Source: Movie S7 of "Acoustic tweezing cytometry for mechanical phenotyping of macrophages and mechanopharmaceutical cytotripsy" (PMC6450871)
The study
The authors attach gas-filled lipid microbubbles to integrins on mouse peritoneal macrophages and push on them with ultrasound pulses, to measure cell mechanics and, with longer and stronger pulses, to test the effect on cells with or without crystal-like inclusions of the drug clofazimine.

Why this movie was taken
It is one of a set (S6-S11) comparing macrophages under the stronger pulses, with and without microbubbles and with different drug treatments. This one is a control macrophage: no clofazimine, no drug crystals and no attached microbubble. Bright field, single panel, no fluorescent marker. The stated protocol is 10 pulses at 1 per second, each 500 ms long, 1.25 MHz, 0.07 MPa, from a transducer tilted at 45°. A label above the image gives the time and whether ultrasound (US) is on or off. The printed clock runs from -1 s to 9.8 s, about 0.1 s per frame. Scale bar 10 µm.

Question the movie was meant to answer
Does ultrasound alone, without a microbubble or drug crystals, change the position, shape or integrity of the macrophage?

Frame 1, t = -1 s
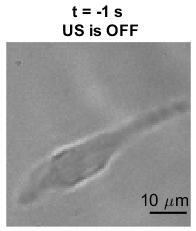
The system is a single mouse peritoneal macrophage, a phagocyte that holds itself to its substrate through integrins. In macrophages generally, integrins link the substrate to a cortex of actin and myosin beneath the membrane, and the balance between adhesion, cortical tension and internal stiffness sets cell shape. Here that balance gives a polarized, spindle-shaped cell: a swollen body, probably housing the nucleus, tapers into a short blunt process at one end and a long process that leaves the field at the other, over 50 µm in all. Such an elongated form implies anchorage along its length, since a poorly attached cell would tend to round up.

The experiment asks whether ultrasound alone disturbs this arrangement. A gas microbubble responds strongly to sound and can pull on the integrins it is bound to; a bare cell, acoustically close to the surrounding medium, should feel far less force, although weak radiation force or streaming remains possible.

At -1 s, with ultrasound off, the macrophage is at its resting baseline. Its outline is continuous, with bright refractile margins along the thicker body, no blebs, and no visible bubble or crystal-like inclusion. A single frame cannot yet show whether it is migrating or remodelling.

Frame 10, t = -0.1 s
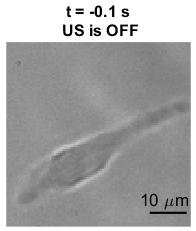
The macrophage holds steady through the 0.9 s before the first pulse: its body, blunt short process and long process keep their outline and position, and no bleb, ruffle or retraction appears. Adhesion and cortical tension therefore look balanced on this timescale.

That stillness does not mean the cell is inactive. In macrophages generally, actin turns over within seconds to minutes, but crawling is slow, for example about 0.24 µm per minute in cultured human macrophages (PMC5802837). Even at 1 µm per minute, 0.9 s would yield only about 15 nm, too little to see here. The cell could be migrating slowly or not at all; this interval cannot tell.

The medium, by contrast, is not quite still. A faint, strongly out-of-focus body, probably debris floating above the cell, drifts about 6 µm away from it over this interval. Together they give the reference for the test: with ultrasound still off, the anchored cell moves less than can be measured while the fluid drifts slowly, so a shift locked to the pulses would stand out as a probable response to sound.

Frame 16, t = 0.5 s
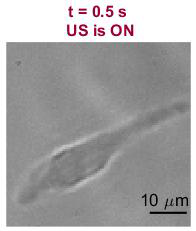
The macrophage comes through its first ultrasound pulse without a visible mechanical response, although the sound is acting on its surroundings. From 0 to 0.5 s with sound on, the body, the blunt short process and the long process keep their outline and position to within about 0.1 µm. Yet the out-of-focus body floating in the medium reverses its drift about 0.1 s after onset and travels some 10 µm toward the side of the blunt process, at about 25 µm/s. The pulse therefore probably drove streaming, or pushed directly on that loose body; its nature and height are unknown.

A viscoelastic cell under a meaningful load would be expected to give a quick elastic shift at onset, then slower creep while the force lasts, and neither appears. Whatever force reaches this anchored cell is therefore probably too weak to shift its adhesions or deform its cortex measurably, which fits the absence of a bubble to concentrate force on integrins.

The margins stay continuous and unblebbed, so there is no sign of gross membrane or cortex failure. Calcium entry, small pores or early actin signalling would be invisible in bright field, and slower contraction could still follow.

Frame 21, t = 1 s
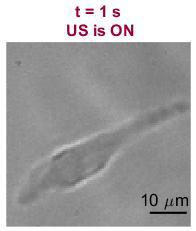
The macrophage shows no recoil when the first pulse ends. Through the pause from 0.6 to 0.9 s, and at 1 s as the second pulse begins, its body, blunt process and long process hold their outline and position. A viscoelastic cell that had been strained would be expected to spring back partly on release, with any plastic part left as a lasting offset, and neither is visible. The sound alone therefore probably stretched the cortex and loaded the integrin adhesions too little to resolve here.

The loose body in the medium gives the contrast: it almost stops once the sound is off, moving no more than about 1 µm between 0.7 and 1 s. Its motion during the pulse was thus probably driven by the sound, and this driving force disappears within about 0.1 to 0.2 s. Nothing lingers that would keep dragging on the cell.

The margins remain continuous and free of blebs, so nothing suggests delayed membrane damage. Half a second is still short for a contractile response, in which signalling to myosin typically takes seconds to tens of seconds in other adherent cells, so a slower reaction building over repeated pulses remains possible.

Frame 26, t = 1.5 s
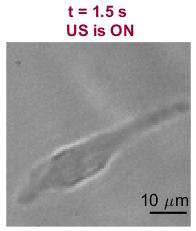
The macrophage withstands its second pulse as it did the first: with sound on from 1 to 1.5 s, its body, blunt process and long process keep their outline and position, and the margins stay continuous and unblebbed. If the first pulse had broken integrin bonds or loosened the actin cortex, the second would be acting on a weakened cell and might produce creep, slippage or retraction. None is visible, so there is no sign of mechanical damage adding up so far.

The floating body moves again with the sound, about 6 µm further in the same direction by 1.5 s, so a pulse-driven flow or push probably recurs. The load such a flow would put on the cell can be roughly estimated. If the body lies at least 10 µm above the substrate and the flow falls evenly to zero there, 25 µm/s gives a shear stress of no more than about 2 to 3 mPa, a very light drag.

The long process is a useful test, because a thin extension would probably bend or slip more readily than the thick body. Its visible part stays within about 0.1 µm of its course, which suggests a weak load, firm anchorage, or both; the movie cannot separate these. Two pulses are still too few to exclude a slower contractile response.

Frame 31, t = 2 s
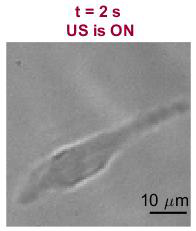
The macrophage again shows no recoil after a pulse. Through the pause from 1.6 to 1.9 s, and at 2 s as the third pulse begins, its body and both processes hold their outline and position, with no bleb or retraction. Slight contrast changes along the margins and inside the body probably come from the defocused halo of the floating body passing over, so they do not indicate organelle movement.

The physics of the sound suggests why. At 1.25 MHz the wavelength in water is about 1.2 mm, far longer than the cell, so the macrophage is probably carried back and forth with the surrounding fluid rather than stretched across its length. At the stated 0.07 MPa, a simple travelling-wave estimate gives an oscillation of only about 6 nm, too small and too fast to see here. Only a steady force, from radiation pressure or streaming, could visibly displace the cell. Something of that kind does seem to act on the loose body, which moved in both pulses and stops again between about 1.7 and 2 s. On the anchored cell, two on-off cycles give no sign of a steady force large enough to matter.

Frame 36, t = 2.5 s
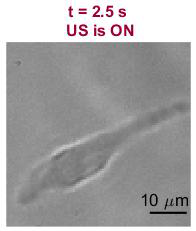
The macrophage's adhesions and cortex hold through the third pulse: from 2 to 2.5 s, with sound on throughout, the body and both processes keep their outline and position, with no creep, blebbing or retraction. The floating body moves for a third time and reaches the edge of the field, so the medium is probably still being driven while the cell stays put. The cell has now had about 1.5 s of sound in total, and fatigue of its integrin bonds or actin network is still not evident.

The bright margins also bear on integrity. They arise because cytoplasm bends light more than the medium does, so a large membrane wound that let protein out or water in would probably dull them or swell the body. Their contrast holds to within a few per cent, which argues against gross leakage, though small, quickly resealed pores would escape notice, and a slower leak might need longer to show.

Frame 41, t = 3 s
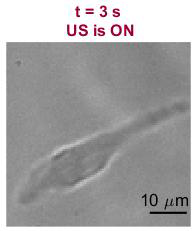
The macrophage shows no recoil after its third pulse, and its body and both processes still hold their outline and position through the pause from 2.6 to 2.9 s and at 3 s, as the fourth pulse begins. Three on-off cycles therefore give no sign that its adhesions or cortex were measurably strained. A shift of the body or of a whole margin by more than about 0.1 µm would have been detected, though a local dent or bulge would probably need to be a few tenths of a micrometre to show.

The time elapsed now makes the absence of blebs slightly more informative. In other cells, when the membrane detaches from the actin cortex or the cortex ruptures, internal pressure inflates a bleb, a process that takes roughly 10 to 20 s to complete (PMC5709380). It is 3 s since the first pulse, so a bleb triggered then could be starting to bulge, yet the margins remain smooth and continuous. Damage from the later pulses would have had less time to show, so delayed blebbing is not excluded.

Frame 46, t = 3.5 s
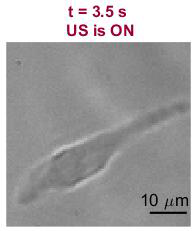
The macrophage holds its shape and grip through the fourth pulse: from 3 to 3.5 s, with sound on throughout, its body, blunt process and long process keep their outline and position, and the margins stay smooth and unblebbed. The cell has now had about 2 s of sound in total, with no sign of creep or of adhesions giving way. The last trace of the floating body leaves the field, so this tracer of motion in the medium is lost.

The direction of the sound adds a check. With the transducer tilted at 45°, any steady push would probably have both a sideways and a vertical part. A sideways push would shear the body over its integrin anchors. A vertical one could flatten or widen the thick body, or shift it in focus and so alter its refractile margins. Neither is visible, although small height changes would escape a single bright-field plane. Slow myosin-driven contraction remains possible, but it has not begun to draw in the blunt tip or visibly shift the part of the long process in view.

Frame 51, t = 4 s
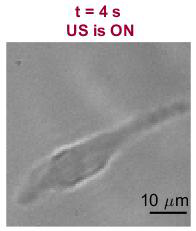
The macrophage stays at rest as the fourth pulse ends: from 3.6 to 3.9 s with sound off, and at 4 s as the fifth pulse begins, its body and both processes hold their outline and position, with no recoil, bleb or retraction.

Four cycles also help rule out adaptation as the reason for this stillness. In other adherent cells, force on integrins can recruit proteins such as vinculin and stiffen the adhesion, so that repeated pulls move it less and less. That pattern would begin with a visible displacement that then shrinks, whereas this cell showed none even at the first pulse. A load too small to produce visible strain from the outset is therefore the more likely explanation, although reinforcement too subtle to see in bright field remains possible.

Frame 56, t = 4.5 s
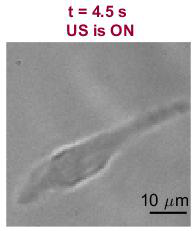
The macrophage keeps its balance of tension and adhesion through the fifth pulse: from 4 to 4.5 s, with sound on throughout, the body and both processes hold their outline and position, without blebbing or retraction. It has now had about 2.5 s of sound in total.

The concave margin where the body narrows into the long process is a useful gauge. In other adherent cells, the curvature of such inward-bowed edges reflects contractile tension pulling against the adhesions at either end, so a change in myosin pull or a slipping anchor would tend to alter it. Here it keeps the same curve throughout, and the mottling inside the body varies only as much as the flicker. Neither contraction nor softening of the cortex is therefore visible, though small changes in tension that leave the shape intact would be missed.

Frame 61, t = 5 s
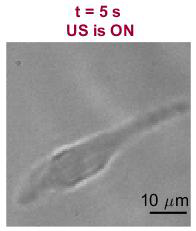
The macrophage again stays at mechanical rest after a pulse: from 4.6 to 4.9 s with sound off, and at 5 s as the sixth pulse begins, its body and both processes hold their outline and position, with no recoil, bleb or retraction. Half the planned pulses have now passed without a visible response.

Heat is another route by which sound could act, since warming can speed myosin motors and make membranes more fluid. At the stated pressure, absorption typical of soft tissue would warm a cell by only around a hundredth of a degree per second, even before heat loss to the medium, so direct heating is probably negligible. A plastic or other absorbing substrate could warm more, and this movie does not measure temperature. Still, neither the shape nor the refractile margins show any progressive change that would suggest heat stress.

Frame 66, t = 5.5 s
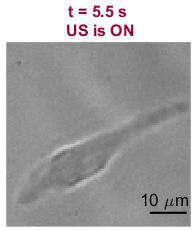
The macrophage stays mechanically quiet through its sixth pulse: from 5 to 5.5 s, with sound on throughout, the body and both processes hold their outline and position. It has now had about 3 s of sound in total, and the first pulse began 5.5 s ago, so the continued lack of blebs makes early cortex rupture a little less likely.

The elapsed time also begins to test an indirect response. Macrophages carry the stretch-activated channel Piezo1 (PMC11563038), and ultrasound can open it in other cells, mainly through streaming. In kidney-derived cells given extra Piezo1, calcium rose when streaming shear reached about 2.8 Pa but not at 1.8 Pa (PMC7804118). That is probably hundreds of times more than the few mPa estimated from the early drift in this medium. Calcium entering this way could activate myosin within seconds and pull in the processes or round up the body. Neither has begun visibly, so any calcium signal has probably been absent or too weak to drive contraction so far. Without a calcium reporter the movie cannot tell these apart, and a slower contraction could still follow.

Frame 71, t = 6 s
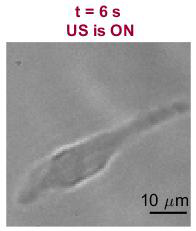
The macrophage remains at mechanical rest after its sixth pulse: from 5.6 to 5.9 s with sound off, and at 6 s as the seventh pulse begins, its body and both processes hold their outline and position, with no recoil, bleb or retraction. The darker patches along the long process vary only as much as the flicker, so they are not evidence of organelle transport.

Six cycles make a test for accumulated strain more sensitive. Living cells generally recover from strain over a broad range of times, and a pause of about half a second would probably leave some of it unrecovered. Strains too small to see in one pulse could then add up, pulse by pulse, into a visible drift of the body or bending of the long process. No such drift has appeared, so any residual strain per pulse is probably a small fraction of the movie's detection limit, unless the cell's own remodelling erases it between pulses.

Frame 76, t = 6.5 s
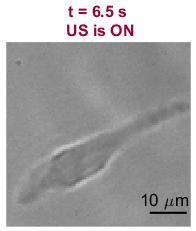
The macrophage stays intact and anchored through its seventh pulse: from 6 to 6.5 s, with sound on throughout, its body and both processes hold their outline and position, and the margins remain continuous and unblebbed. It has now had about 3.5 s of sound in total.

Cavitation is the usual way ultrasound wounds cells: an oscillating or collapsing gas bubble shears the nearby membrane and can tear it away from the actin cortex. At the stated pressure and frequency the mechanical index is only about 0.06, so without a gas nucleus the sound is very unlikely to form bubbles of its own. No bubble appears beside this cell, and its surface shows no local dent or tear that a hidden one might cause. The membrane is therefore probably spared because nothing nearby concentrates the acoustic energy, although pores below the resolution of bright field cannot be excluded.

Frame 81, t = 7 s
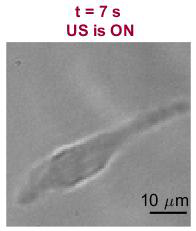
The macrophage shows no recoil after its seventh pulse: from 6.6 to 6.9 s with sound off, and at 7 s as the eighth pulse begins, its body and both processes hold their outline and position, with no bleb or retraction. Slight contrast changes at the blunt tip are no larger than flicker.

Eight seconds of record now say a little about the cell's own activity. Crawling at around a micrometre per minute would have moved it only about 0.1 µm, at the limit of what could be measured, and slower crawling less. Ruffles and fast lamellipodia in active macrophages can advance several micrometres per minute, enough to approach visibility over this time, yet the blunt tip shows none; the far end of the long process is out of view. The actin at the visible edges is therefore probably in a quiet, balanced state, and the pulses have not visibly triggered protrusion. Thin, low-contrast ruffles could be missed in bright field, and a response taking minutes lies beyond this movie.

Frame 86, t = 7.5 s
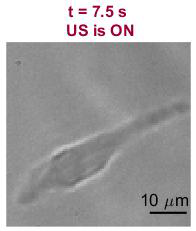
The macrophage keeps its shape and attachment through its eighth pulse: from 7 to 7.5 s, with sound on throughout, its body and both processes hold their outline and position, and the margins stay continuous and unblebbed. It has now had about 4 s of sound in total. The streaks inside the body change only as much as the flicker, so they do not show the cytoplasm or nucleus shifting.

Membrane reserve could help explain why the cell stays intact, though it would not by itself explain the lack of movement. In macrophages generally, the surface is thrown into folds and ruffles that can flatten to supply area during spreading or phagocytosis. A slight stretch would probably unfold some of this reserve before straining the lipid bilayer toward rupture. Such folds are below what this movie resolves, so minor unfolding would go unseen, but with no visible deformation there is little sign that the reserve is being drawn on.

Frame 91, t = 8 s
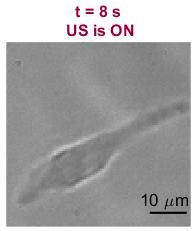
The macrophage again shows no recoil after a pulse: from 7.6 to 7.9 s with sound off, and at 8 s as the ninth pulse begins, its body and both processes hold their outline and position, with no bleb or retraction.

A grip that lasts this long is probably a collective property. In other work, single integrin bonds typically last seconds to tens of seconds, and macrophages hold on largely through podosomes, actin-rich contacts that assemble and dissolve over minutes. Many bonds have therefore probably broken and re-formed since the first pulse, while their neighbours carried the load. If the sound had sped unbinding well beyond rebinding, the tips would be the likely places to slip, because tension along the cell pulls on them, yet the visible blunt tip stays put. The anchorage of the long process beyond the field cannot be checked directly, and bright field does not resolve the contacts themselves.

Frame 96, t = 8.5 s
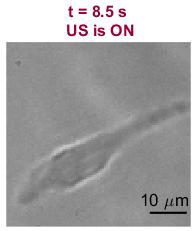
The macrophage holds its shape and anchorage through the ninth pulse: from 8 to 8.5 s, with sound on throughout, its body and both processes keep their outline and position, and the margins stay continuous and unblebbed. It has now had about 4.5 s of sound in total.

A subtler effect is still possible. In other adherent cells, brief stretch can fluidize the cytoskeleton: F-actin is lost and the cell softens, then gradually re-solidifies (PMC2917357). Ultrasound at 1 MHz and about 1 W/cm² did so in airway muscle cells, which recovered within 200 s (PMC9139135); the pressure stated here corresponds to only about 0.16 W/cm² while the sound is on. Such softening need not change the outline quickly, because adhesions, and probably microtubules and vimentin along the long process, could hold the spindle shape meanwhile. This movie therefore supports preserved shape and gross integrity, but unchanged stiffness would need a mechanical probe, such as the attached microbubble this control lacks.

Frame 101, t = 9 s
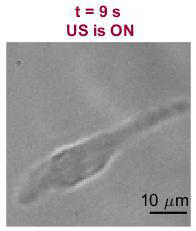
The macrophage again shows no recoil after a pulse: from 8.6 to 8.9 s with sound off, and at 9 s as the tenth and last planned pulse begins, its body and both processes hold their outline and position, with no bleb or retraction. Nine complete on-off cycles now agree.

The cell's interior is the remaining place to look for harm. Cytoplasm, nucleus and ordinary organelles differ only modestly from one another in density and stiffness, so at this wavelength they probably move almost together with the sound, with little shear between them. A drug crystal would be a stiffer, probably denser body that could respond differently from the cytoplasm around it, but this control contains none. The mottling inside the body shows no lasting rearrangement, as expected for a cell without such an inclusion, though displaced small organelles or a leaky lysosome would not be resolved here.

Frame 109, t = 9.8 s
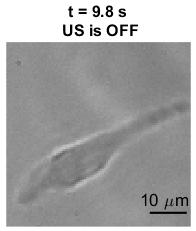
The macrophage ends the protocol in the state in which it began. Its body and both processes hold their outline and position through the tenth pulse, from 9 to 9.5 s, and show no recoil with sound off by 9.8 s. After about 5 s of total sound, the margins remain smooth, refractile and unblebbed. A second out-of-focus body, just entering the edge of the field, shifts a few micrometres during this pulse and then pauses, so loose material in the medium probably still moves while the anchored cell does not.

For this cell, then, ultrasound alone caused no visible change in position, shape or gross integrity. The simplest explanation is that, with no bubble to concentrate acoustic force on integrins and no crystal inside, too little load reached the adhesions and cortex to strain them measurably. The companion movies fit this. On a control macrophage with a bubble, the bubble jumps about 1.5 to 2 µm in the first pulse, and with both bubble and crystal the inclusion is shifted and turned. A crystal-loaded cell without a bubble shows no such movement. This points to the bubble rather than to the sound itself.

The evidence is one cell, followed for only about 0.3 s after the last pulse. Small pores, softening, signalling, and contraction or death over minutes remain untested.

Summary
A macrophage holds its shape by balancing integrin adhesion to the substrate against tension in its actin-myosin cortex. To disturb that balance, ultrasound must deliver a steady load to the adhesions or cortex. A gas bubble can concentrate such a load; a bare cell, acoustically similar to the medium, should feel little.

This macrophage is a spindle over 50 µm long, with a thick body, a blunt short process and a long process leaving the field. It was steady from -1 s until the first pulse at 0 s. Through ten pulses, each on for about 0.5 s and starting every second from 0 to 9 s, it showed no shift or creep with sound on and no recoil with sound off. By 9.8 s, after about 5 s of total sound, its outline matched the start, and its margins were still smooth, refractile and unblebbed.

The sound did seem to act on the medium. An out-of-focus body floating over the field moved about 6 to 10 µm in each of the first two pulses, nearly stopped in the pauses, moved on to the field edge in the third, and was gone by about 3.5 s. The anchored cell did not follow. Probably too little force reached its adhesions and cortex to strain them measurably.

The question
For this cell, no: ultrasound alone caused no visible change in position, shape or gross integrity. The frames at -1 s (off), 2, 4.5 and 7 s (on) and 9.8 s (off) show the same body outline, blunt tip and visible part of the long process. The limit is about 0.1 µm for a shift of the body or a whole margin, and a few tenths of a micrometre for a local bulge.

The companion movies support the comparison: on a control macrophage with a bubble, the bubble jumped about 1.5 to 2 µm in the first pulse, whereas a crystal-loaded macrophage without a bubble did not visibly move.

The movie answers clearly for position and shape over these seconds, but only partly for integrity, because bright field cannot show small pores, calcium entry or softening. It follows one cell for only about 0.3 s after the last pulse, and part of the long process is out of view. Delayed effects and cell-to-cell variation are untested.

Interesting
1. The macrophage is strongly elongated. In other work, elongation accompanies alternative (M2-like) activation and can itself promote it (PMC9327399), but migration or substrate texture could also produce it. That the shape is real is certain; its link to activation is a guess. Staining for arginase-1 and iNOS, alongside minutes of tracking, would test this.

2. The long process carries uneven dark patches that look similar at -1 and 9.8 s. They could be organelles held along microtubules, or variations in thickness. Confidence is low, because the patches are near the resolution limit. Mitochondrial and lysosomal dyes with tubulin labelling would distinguish these.

3. The visible edges show no ruffling or protrusion over nearly 11 s. The cell may be in a quiet, stably anchored state, or its ruffles may be too thin to see. Confidence is moderate for the stillness and low for the cause. Longer imaging with an actin reporter, followed by CSF-1 to provoke ruffling, would show whether it can still respond.

4. The floating body moved in step with the pulses, at up to about 25 µm/s. This suggests acoustic streaming, or a direct push on the body, too gentle to move an anchored cell. Confidence is moderate for the timing and low for the cause: it is one object of unknown height, it was already drifting before the first pulse, and a similar body over the crystal-loaded cell without a bubble drifted steadily whether sound was on or off. Tracer beads at known heights would measure the flow and the shear on the cell.

